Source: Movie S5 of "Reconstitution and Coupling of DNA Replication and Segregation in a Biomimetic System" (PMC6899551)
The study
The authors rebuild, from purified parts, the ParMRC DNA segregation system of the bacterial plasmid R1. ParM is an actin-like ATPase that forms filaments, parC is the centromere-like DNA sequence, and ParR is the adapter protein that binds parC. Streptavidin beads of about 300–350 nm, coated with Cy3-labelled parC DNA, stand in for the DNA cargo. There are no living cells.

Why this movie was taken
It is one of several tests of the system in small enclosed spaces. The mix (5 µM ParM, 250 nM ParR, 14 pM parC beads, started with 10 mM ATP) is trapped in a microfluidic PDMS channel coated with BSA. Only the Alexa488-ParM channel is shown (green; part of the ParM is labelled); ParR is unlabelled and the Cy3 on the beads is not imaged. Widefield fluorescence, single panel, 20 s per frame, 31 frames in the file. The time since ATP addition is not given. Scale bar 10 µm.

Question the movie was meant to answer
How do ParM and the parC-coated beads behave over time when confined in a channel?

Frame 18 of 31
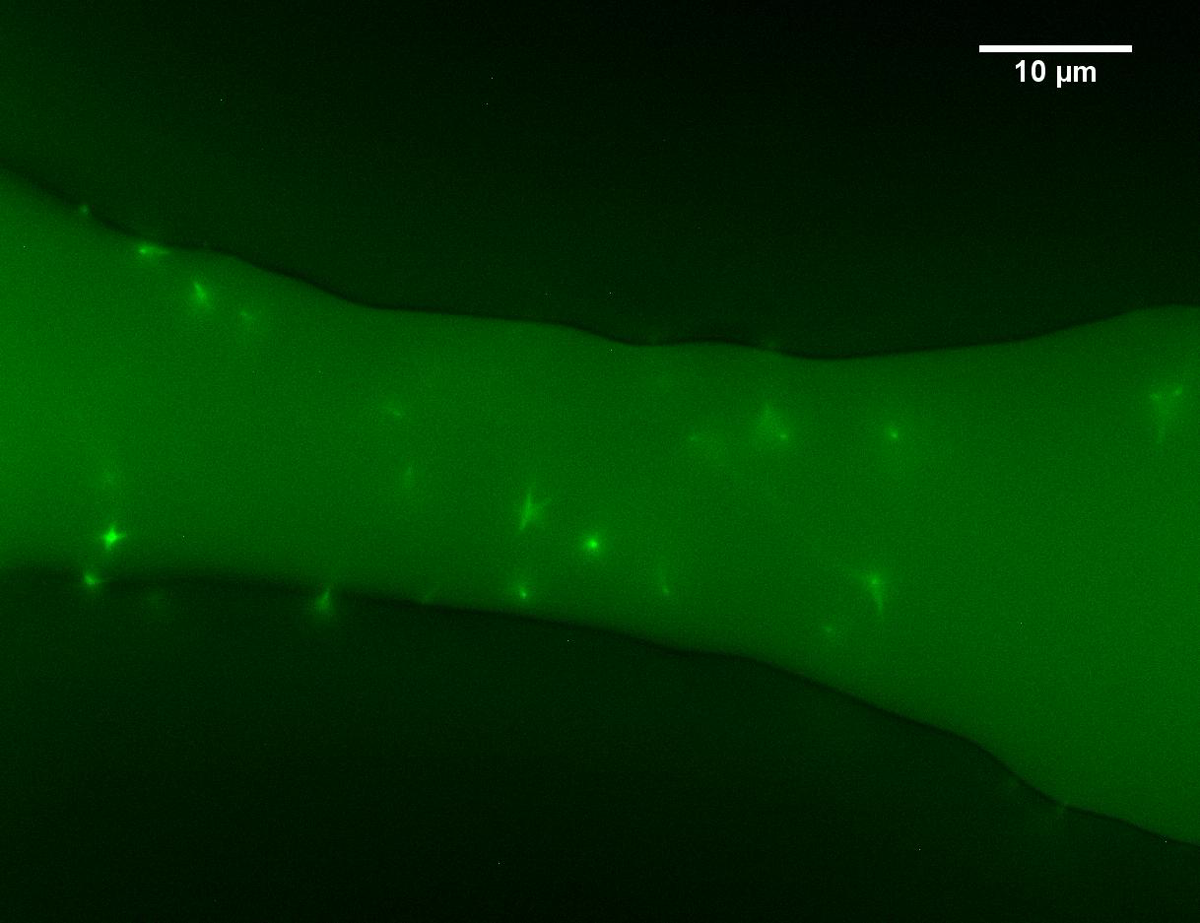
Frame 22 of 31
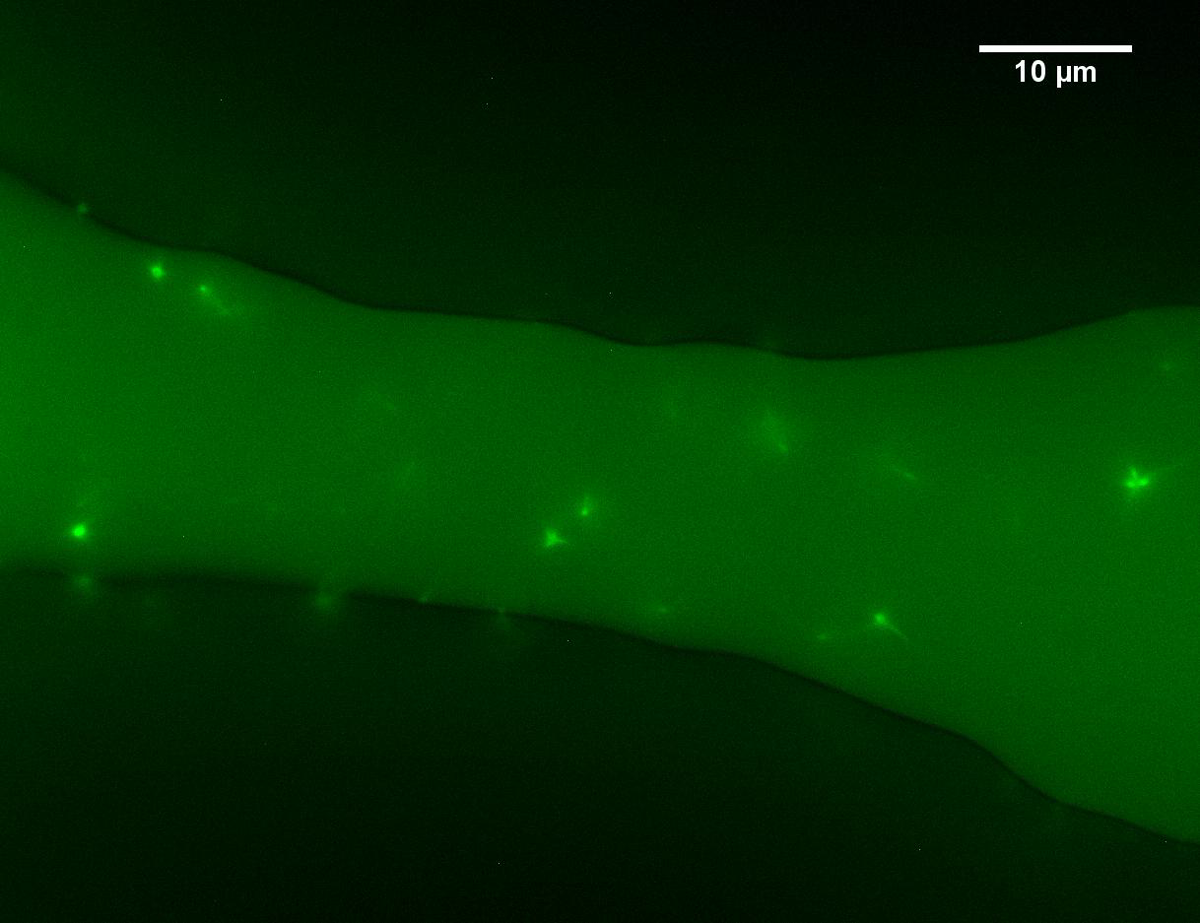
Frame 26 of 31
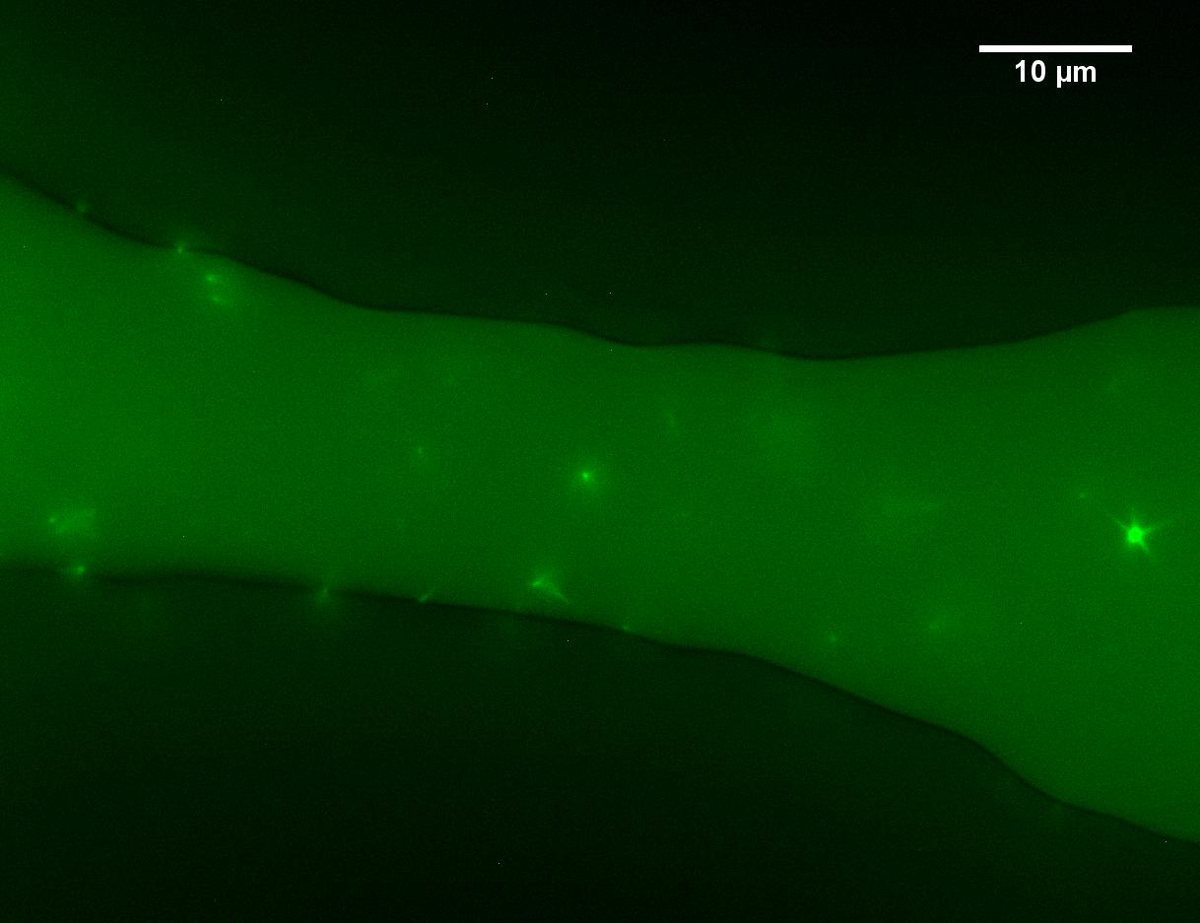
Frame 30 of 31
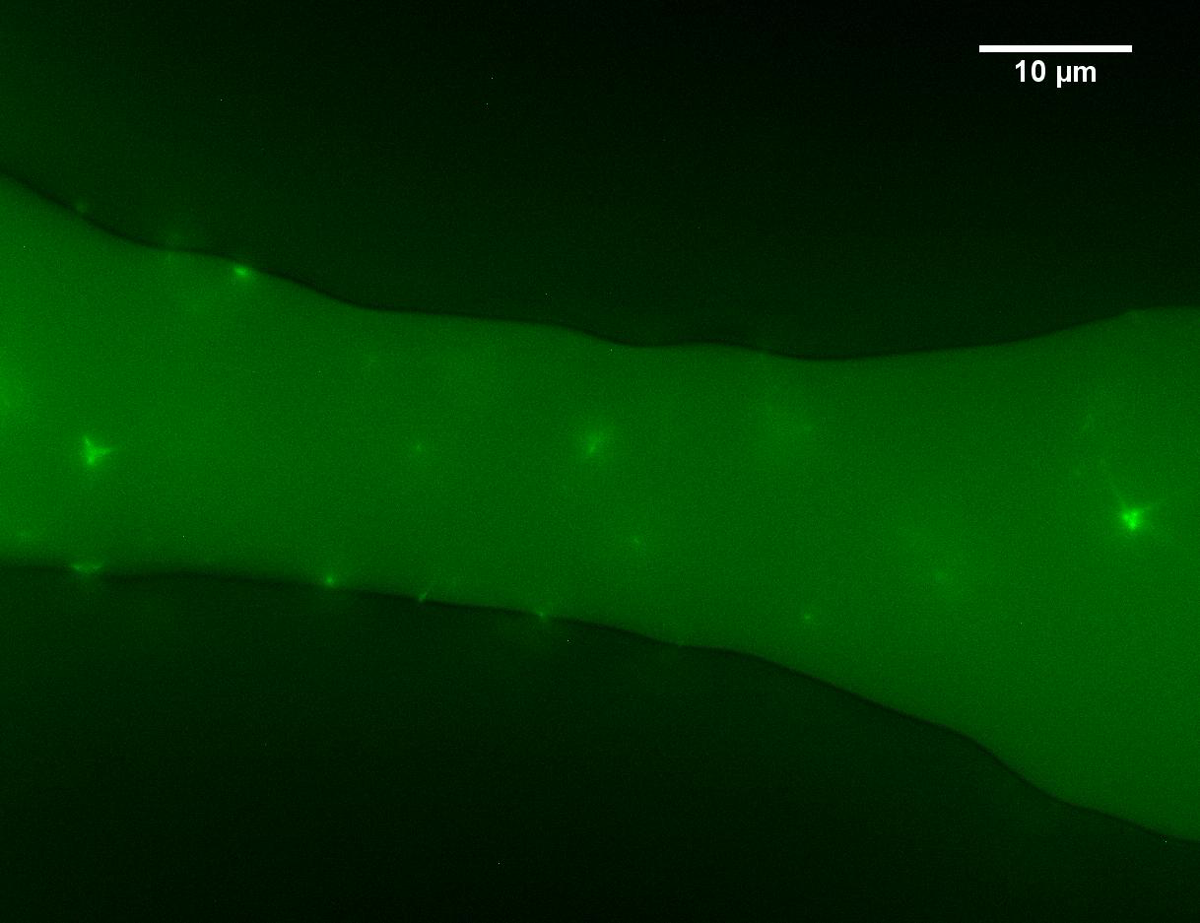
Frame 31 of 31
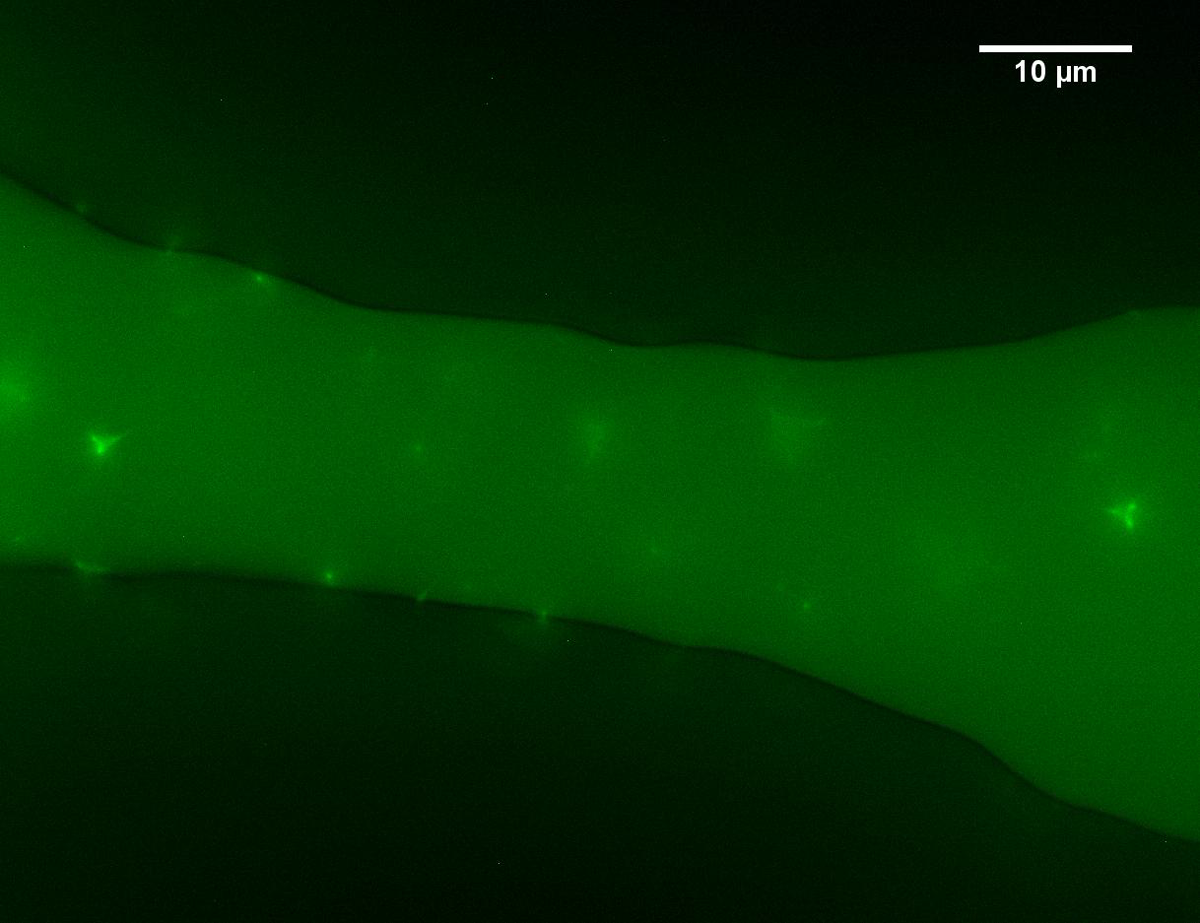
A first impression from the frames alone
The second 'segregating pair' may be two cargoes passing in opposite directions, not a spindle. Seen: the upper partner was already rising from the lower wall (from about frame 12) before the two met, and it kept a similar pace during and after the meeting (very roughly 1.5-2 µm/min). The armed partner was already descending when it came into focus at frames 17-19, above the other, and it went on to the lower wall at roughly 2 µm/min. They approach, their axis turns, and they part at about 3.5 µm/min, close to the sum of the two earlier speeds and close to the approach rate. No continuous bundle is resolved. Inference: a pairing event should change the velocities, but here the separation looks like a continuation of motion each cargo already had. This weakens the earlier reading that ParM elongation between these two drove them apart. It also means a match to ParM growth speed is weak evidence for a spindle unless velocities before contact are checked. The earlier 'turning about each other' of two compact foci in frames 15-18 looks like the same kind of pass.

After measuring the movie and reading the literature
Two passing ParM beads: one changed course
In one meeting of two DNA-coated beads carrying ParM filaments, one bead kept its course while the other stalled for about 40 seconds and reversed its sideways motion; no bridge between them is clearly seen, so what turned it is unknown.

Stated first: the tests that would settle this (bead label, z-stacks, 1-2 s sampling) cannot be run on this file, and the one population test available came out against coupling. Everything below concerns one meeting in one movie.

The first reader proposed that two ParM-decorated beads did not push each other apart but passed, each keeping a motion it already had. Tracking supports this for one of the two.

The compact bead, R, slid along the lower wall at about 2 µm/min, left it around frames 12-14, and rose at 2.00 µm/min before the meeting, 1.93 during it and about 1.5 afterwards. Its change at closest approach is ordinary. Nothing in its track needs a push from A.

The armed bead, A, is most likely a star that had risen from the lower wall, met a third bead and blurred out of focus; that identity is inferred. It was descending for about three frames before the meeting. It closed diagonally on R, stalled for about 40 s at a projected gap of 2.4 µm, reversed its sideways motion, and left for the wall at 2.3-2.5 µm/min. The change, 3.39 µm/min, exceeds 254 of 254 comparison windows, but a wider set reaches 3.36, so it is extreme rather than unique. It is far above tracking noise. Constant velocity for both beads is rejected; the first reader's own refutation, a change in both, is not met.

No bridge is clearly resolved. A line test that finds the visible spindle at frames 16-17, but not at 15, gives only a marginal signal between A and R at frames 25-26. Lack of recoil in R is weak evidence against coupling: in one Movie S3 event with a detectable bridge, one bead moves about 1.46 µm/frame while its partner is nearly still, although that partner had moved just before.

The best reading is a brief one-sided interaction, about 50%; an independent crossing with a coincidental turn is about 35%. In favour of the latter, across the other tracks beads near a neighbour (116 windows) do not change velocity more than those farther away (151 windows, p=0.36). The cause of A's turn is untested.

The source paper uses this movie only as evidence that confinement sustains segregation. It already reports beads shuttling between neighbours and models aster pushing at walls. This event is an instance of known behaviour. What is left is methodological: in this pair a separation rate alone does not prove a spindle, because R was already moving at about 2 µm/min.

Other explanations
1. Independent crossing, with A's turn caused by something else (its other arms, an unseen partner out of focus, the wall). About 35%. For: R unperturbed, no clear bundle, negative population test. Against: timing and size of A's change. Only the version in which both beads keep constant velocity is rejected.
2. A spindle driving the whole 3.5 µm/min separation. About 8%. For: A leaves only after contact. Against: R was already rising at the same speed; no bridge like that at f16-17.
3. Flow carrying one or both. About 7%. Against: no stage drift; velocities of neighbours within 8 µm are weakly opposed (v.v -0.34 to -0.14). For: v.v is weakly positive at 8-12 µm (0.24), and height-dependent flow cannot be excluded in one plane.

Swapped identities are unlikely: A keeps arms, R stays compact, and they stay at least 2.36 µm apart.

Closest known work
Nearest: PMC6899551, the source (opened): repeated segregation of one bead between neighbours, and wall pushing by asters. Same: a bead changes direction after meeting a neighbour. Left as new: only the velocity check of this single pair before and after contact.

PMC3794156 (opened, passages): bipolar spindle of antiparallel ParM filaments drives segregation (citing Gayathri 2012); no bead crossing in the passages read.
PMC11164925 (opened, passages): ParMRC in GUVs; summarises earlier bead work; no passing-versus-pushing analysis in the passages read.
PMC4911067 (opened, passages): pSK41 ParM filaments in E. coli; different question.
PMC2851738 (Garner 2007) and PMC2064542: tried, not in the open collection, so not checked.

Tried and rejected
- Stage drift, repeated frames: none.
- Common flow: not supported by nearby velocities, not excluded.
- Bundle search with positive control: marginal at f25-26; averaged f24-26 shows no clear line.
- Population test that proximity raises velocity change: negative.
- R with B (f15-18) as the same ballistic pass: not clean. Closest approach 3.63 µm at f16. B changed by 2.25-2.67 µm/min at f15-17 while nearing the wall.
- Automatic links favour smooth tracks, so the comparison velocity changes may be too small and A may look more extreme than it is.
- The third centroid check on A and the S3 contrast after f24 did not run (script error); S3 had only 1-2 control rays from f22.

